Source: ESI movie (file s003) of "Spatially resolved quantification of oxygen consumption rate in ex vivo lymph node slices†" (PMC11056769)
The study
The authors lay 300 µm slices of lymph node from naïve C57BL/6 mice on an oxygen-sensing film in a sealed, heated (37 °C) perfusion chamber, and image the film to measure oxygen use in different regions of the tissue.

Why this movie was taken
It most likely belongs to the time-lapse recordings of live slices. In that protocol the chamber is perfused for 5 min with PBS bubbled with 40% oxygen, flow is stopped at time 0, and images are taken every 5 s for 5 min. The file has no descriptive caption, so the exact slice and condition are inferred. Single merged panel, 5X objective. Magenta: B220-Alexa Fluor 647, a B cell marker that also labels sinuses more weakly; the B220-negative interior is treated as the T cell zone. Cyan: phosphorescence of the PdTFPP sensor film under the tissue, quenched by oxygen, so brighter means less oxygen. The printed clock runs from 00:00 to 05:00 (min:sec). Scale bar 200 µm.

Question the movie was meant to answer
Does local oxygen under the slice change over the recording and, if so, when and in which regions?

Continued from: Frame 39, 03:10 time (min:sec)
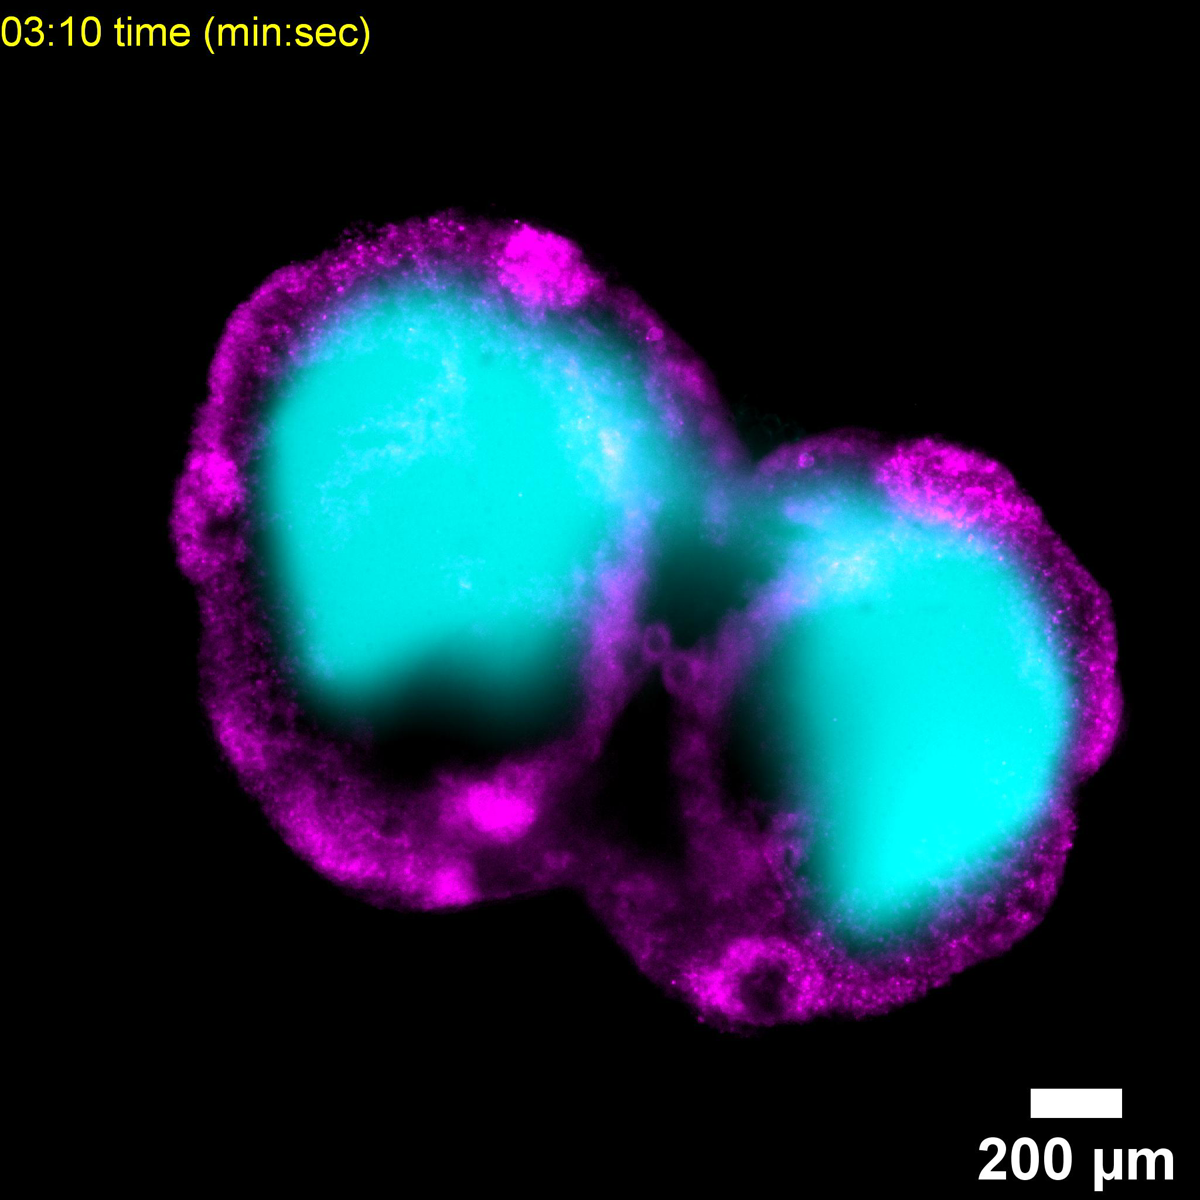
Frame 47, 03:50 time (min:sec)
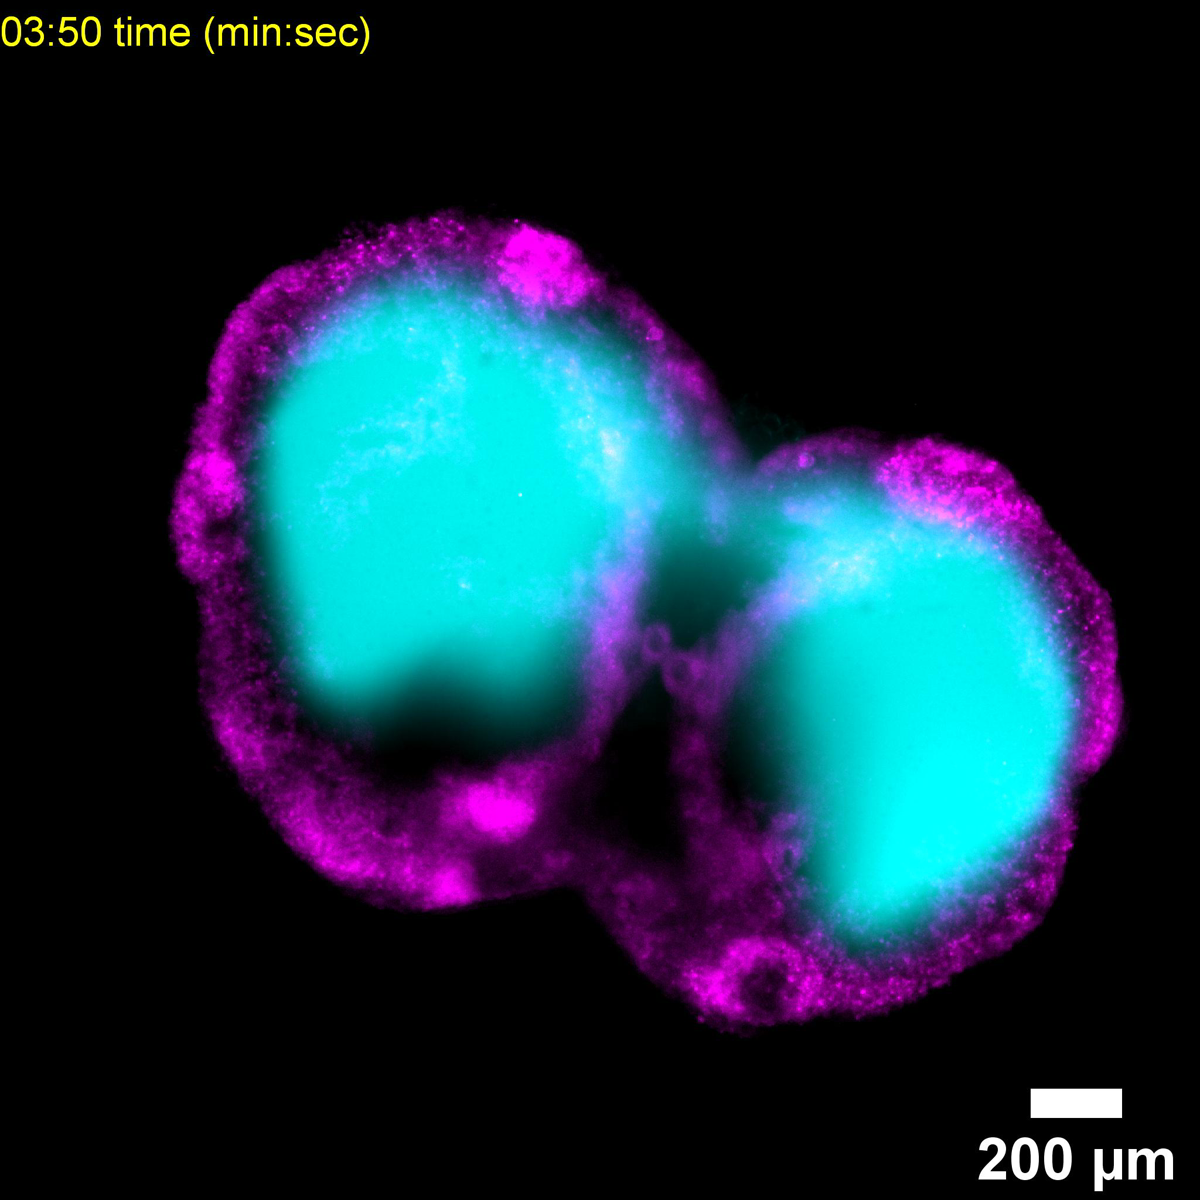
The slice has not reached a steady state, although the spread of its deficits has slowed further. Over these 40 s the larger lobe's deficit gains about 20 µm toward its deeper interior and nearly 40 µm beside the inner B220-positive band, and the smaller lobe's inner border gains about 15–25 µm. The bridge between the lobes brightens by about a fifth to a quarter, and faint signal passes the paired rings into the top of the lower cleft. The cortex-facing limits move about 10 µm or less along most of the rim.

This slowing does not mean that the cells have stopped respiring. Oxygen can diffuse a few hundred micrometres in 40 s, so if consumption had largely failed, the graded borders should flatten and retreat as oxygen seeped back in. They still advance, so cells in and around the deficits are probably consuming what arrives faster than it is replaced. Along the outer cortex, supply from edge fluid probably comes closest to matching demand.

More than half of the smaller lobe's follicle and part of the larger lobe's nearest follicle now overlie detectable signal, while the follicles on the far side and most of the lower cleft do not. The early rise carries more information about regional consumption rates than this late pattern, which diffusion also shapes and which is limited by supply wherever oxygen has nearly run out.

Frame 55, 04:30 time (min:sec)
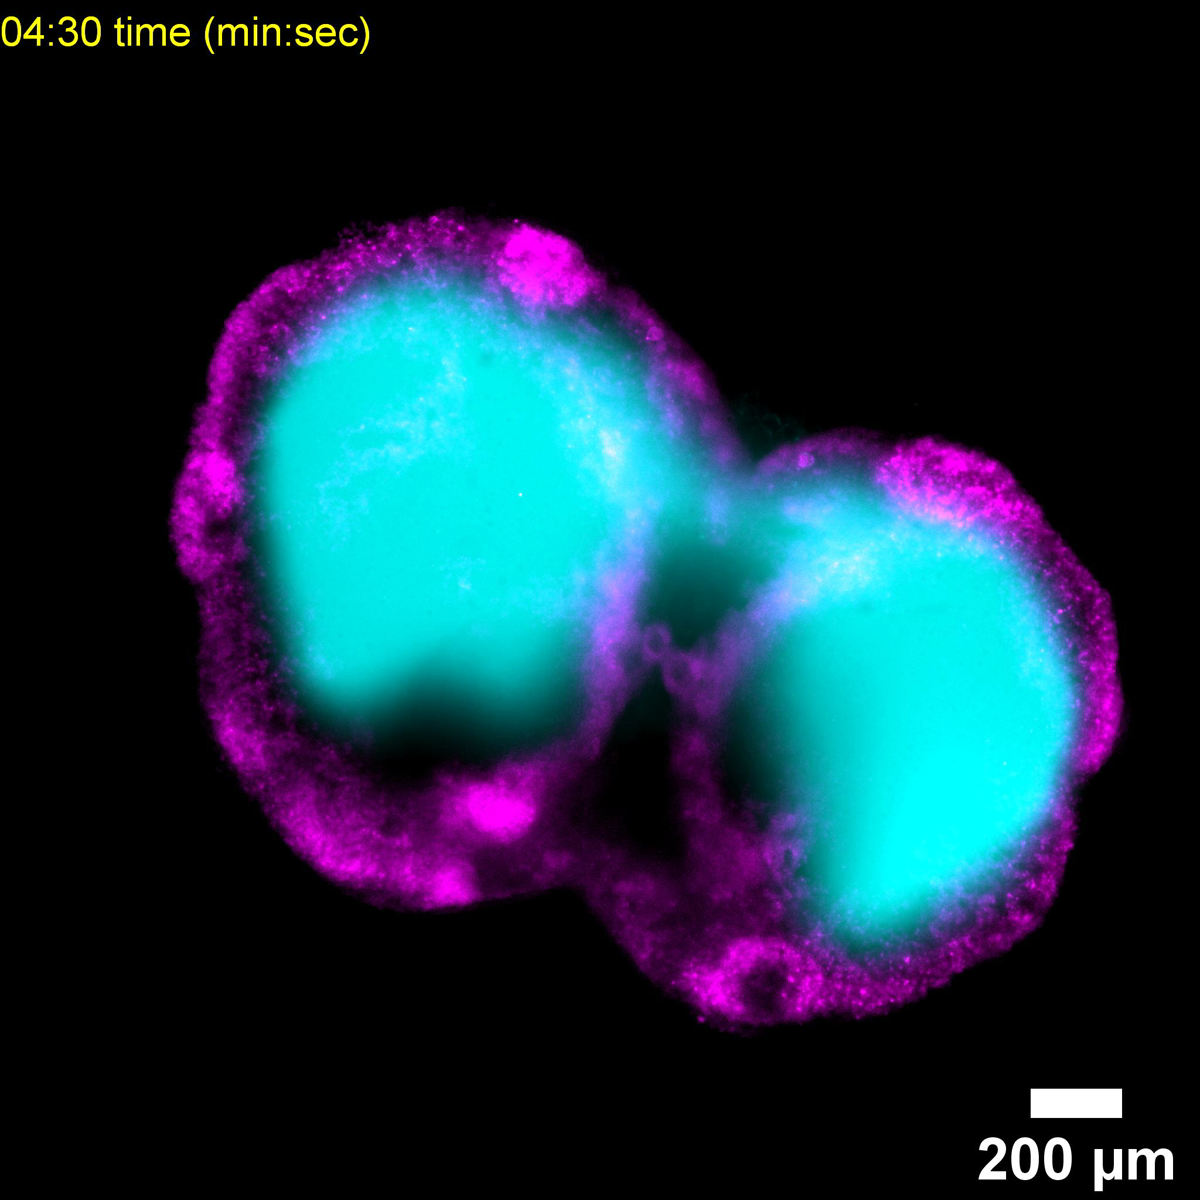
The slice's oxygen landscape still changes slowly: each inner border gains about 10–25 µm over these 40 s, the bridge brightens by a further 10–15%, and the area of strong deficit grows by about 5%. Oxygen can cross a 300 µm slice by diffusion in roughly 20–30 s, so graded borders that persist this long without flow are more likely maintained by consumption than left over from a slow delay. Their continued advance strengthens the earlier inference that cells are still respiring: without them, oxygen from the surrounding fluid and replete tissue should have blurred these borders.

The sealed fluid's reserve is finite, so its gradual drawdown probably drives part of this drift. The outer cortex changes least, by less than 10 µm, which suggests that edge fluid still nearly meets demand there. In the larger lobe only a narrow strip of B220-negative interior is still free of visible signal, so much of the deep interior was late to deplete rather than exempt. The follicles on the far side stay below threshold; lower respiration, thinner tissue or fluid between slice and film could each explain this, and the movie cannot separate them.

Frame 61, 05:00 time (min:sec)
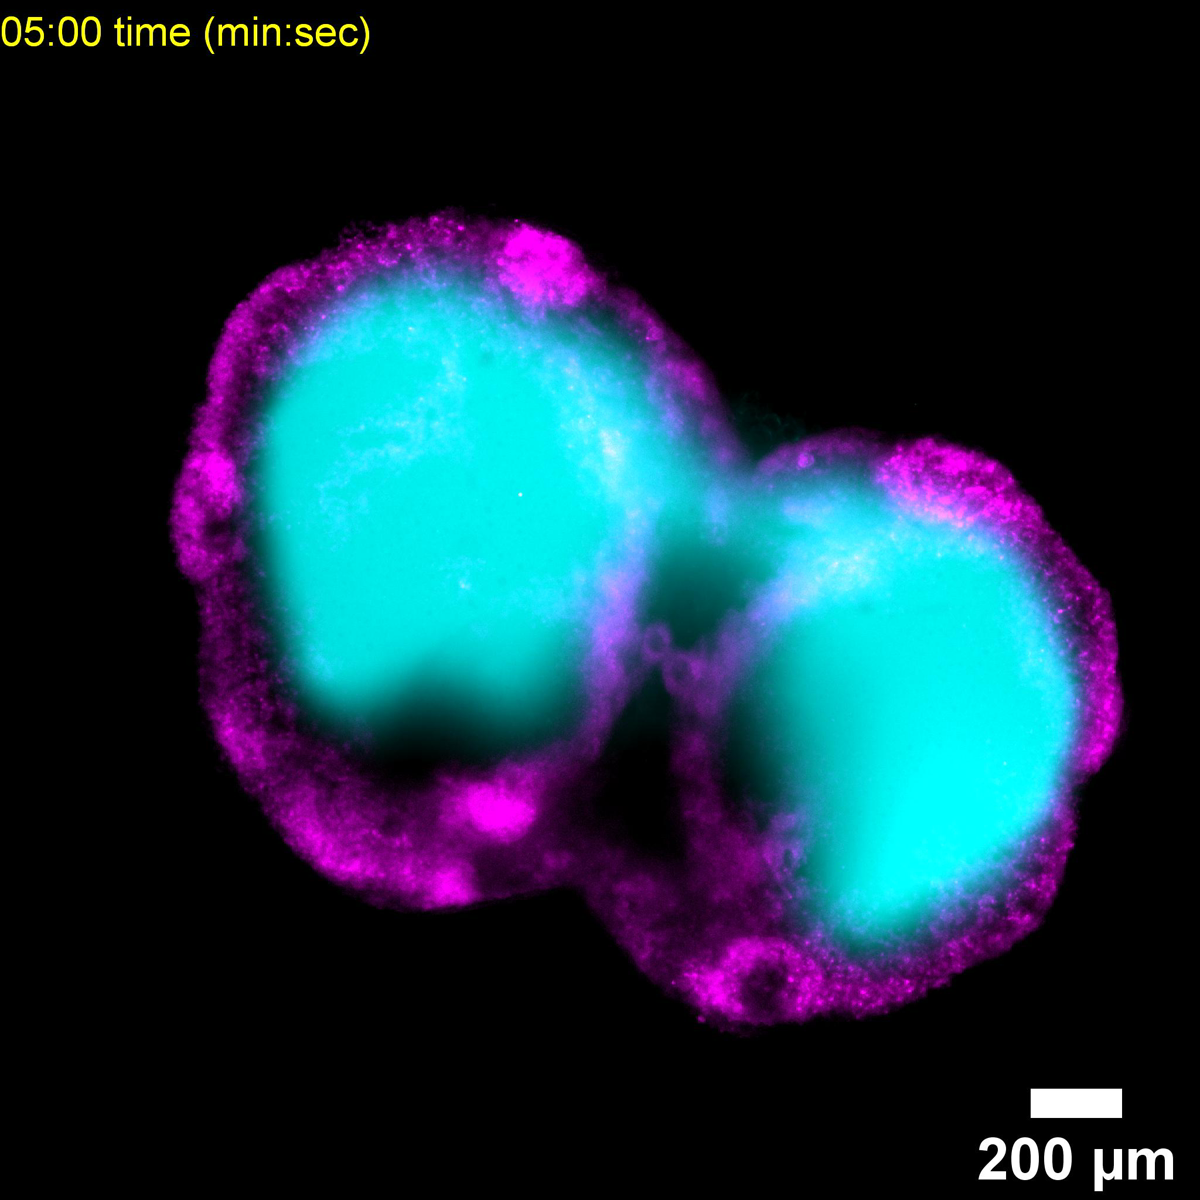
The slice ends the recording still losing oxygen slowly, without reaching a plateau. Over these 30 s the inner borders gain roughly 5–20 µm and the bridge brightens by a further 5–10%, about the same pace as in the preceding 40 s, while the cortex-facing limits hold to within a few micrometres. The larger lobe's core holds a steady signal below the display's ceiling, which suggests that its oxygen is already near the lowest level the film can report; only part of the smaller lobe's core is clipped by the display.

Oxygen under the slice therefore does change, but regionally. It falls first in an off-centre part of each lobe's interior, within 10–25 s of the clock's start, then spreads into some B220-positive bands, the cleft and the follicles beside the deficits. Spread slows steadily, to about an eighth of its pace at 0:40–1:10. By now signal lies under more than half of the smaller lobe's follicle, strongly at its inner margin, but the follicles on the far side never show any.

Respiration is the likely sink, but a killed or respiration-inhibited slice would be needed to confirm it. Because depletion divides the T cell zone itself and also reaches B cell tissue, this movie alone does not show that T cells consume more oxygen than B cells.

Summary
This lymph node slice has no blood supply, so its cells live on oxygen diffusing in from the medium and are probably spending it on mitochondrial respiration. PdTFPP phosphorescence reports the balance beneath the tissue. At 00:00 no signal shows, consistent with oxygen-replete tissue. Once flow has presumably stopped, demand outruns supply first in an off-centre part of each B220-negative interior, in the smaller lobe at 0:10 and the larger by 0:20–0:25. By 1:10 both deficits span several hundred micrometres and reach some inner B220-positive tissue, and by 1:50 a weaker deficit bridges the upper cleft. The first-depleted cores level off within about a minute, mostly below the display's ceiling, so oxygen there is probably close to zero. The cortex-facing limits slow early, while the inner borders and the bridge keep advancing. The area of strong deficit grows at about 9,000 µm²/s around 1:00, 4,000 around 2:10 and 1,200 near 5:00, so spread slows steadily but has not stopped. Graded borders that still advance without flow suggest that consumption continues to exceed diffusion from a shrinking reserve.

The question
Yes, local oxygen under the slice falls, and it does so regionally. The answer is clear for timing and place but partial for cause. The 00:00 frame shows no deficit, 1:10 shows two foci within the B220-negative interiors, 2:30 shows spread to inner B220-positive bands and the cleft, and 3:50 and 5:00 show slow further growth. The T cell zones deplete unevenly, leaving only a narrow strip of the larger lobe's interior without visible signal at the end. B cell follicles differ by position: at 5:00 signal lies under about 60% of the smaller lobe's follicle and faintly under nearly half of the larger lobe's nearest one, but not under those on the far side. The movie therefore cannot rank T against B cells, especially as oxygen and film light can spread sideways. In the paper's other two recordings, one slice (s001) shows no rise in sensor signal over 5 min, so the signal need not rise by itself; its treatment is not stated in the file. The other (s002) shows deficits that also begin in B220-negative interiors, from about 0:35, and still grow at 5:00. A display threshold, uncalibrated signal, clipping in part of the smaller lobe's core and no identified killed-slice control prevent conversion to consumption rates.

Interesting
1. The B220-negative interior is functionally divided: depletion starts behind fairly straight borders, and in the smaller lobe a break in the signal gradient near the early border stays fixed from about 1:50 to 5:00. This could mark paracortex against medulla, denser cells, or uneven thickness, film brightness or film contact. The division is clear, its cause uncertain. Stain for CD3, LYVE-1 and nuclei, measure thickness, then flip or rotate the slice.

2. The cleft tissue loses oxygen later and more slowly than either lobe, and its signal is still rising at 5:00; it weakens toward two vessel-like rings, which faint signal passes after about 3:10. Drainage by both lobes is likely; any influence of the rings, such as a fluid-filled lumen acting as a reserve, is a guess. In the outer notch, round bodies about 30–50 µm across light up at their edges and are probably fat cells. Separate the lobes, stain with CD31, LYVE-1 and a lipid dye, and model diffusion.

3. A B220-positive cluster surrounds a B220-poor core. The core never shows signal, and only the cluster's margin facing the smaller lobe's deficit does so, faintly and late. A germinal centre is a poor fit, because its B cells normally express B220; a vessel, T cell pocket or tear is possible. Confidence is low. Stain for CD3, CD31 and nuclei in serial optical sections.

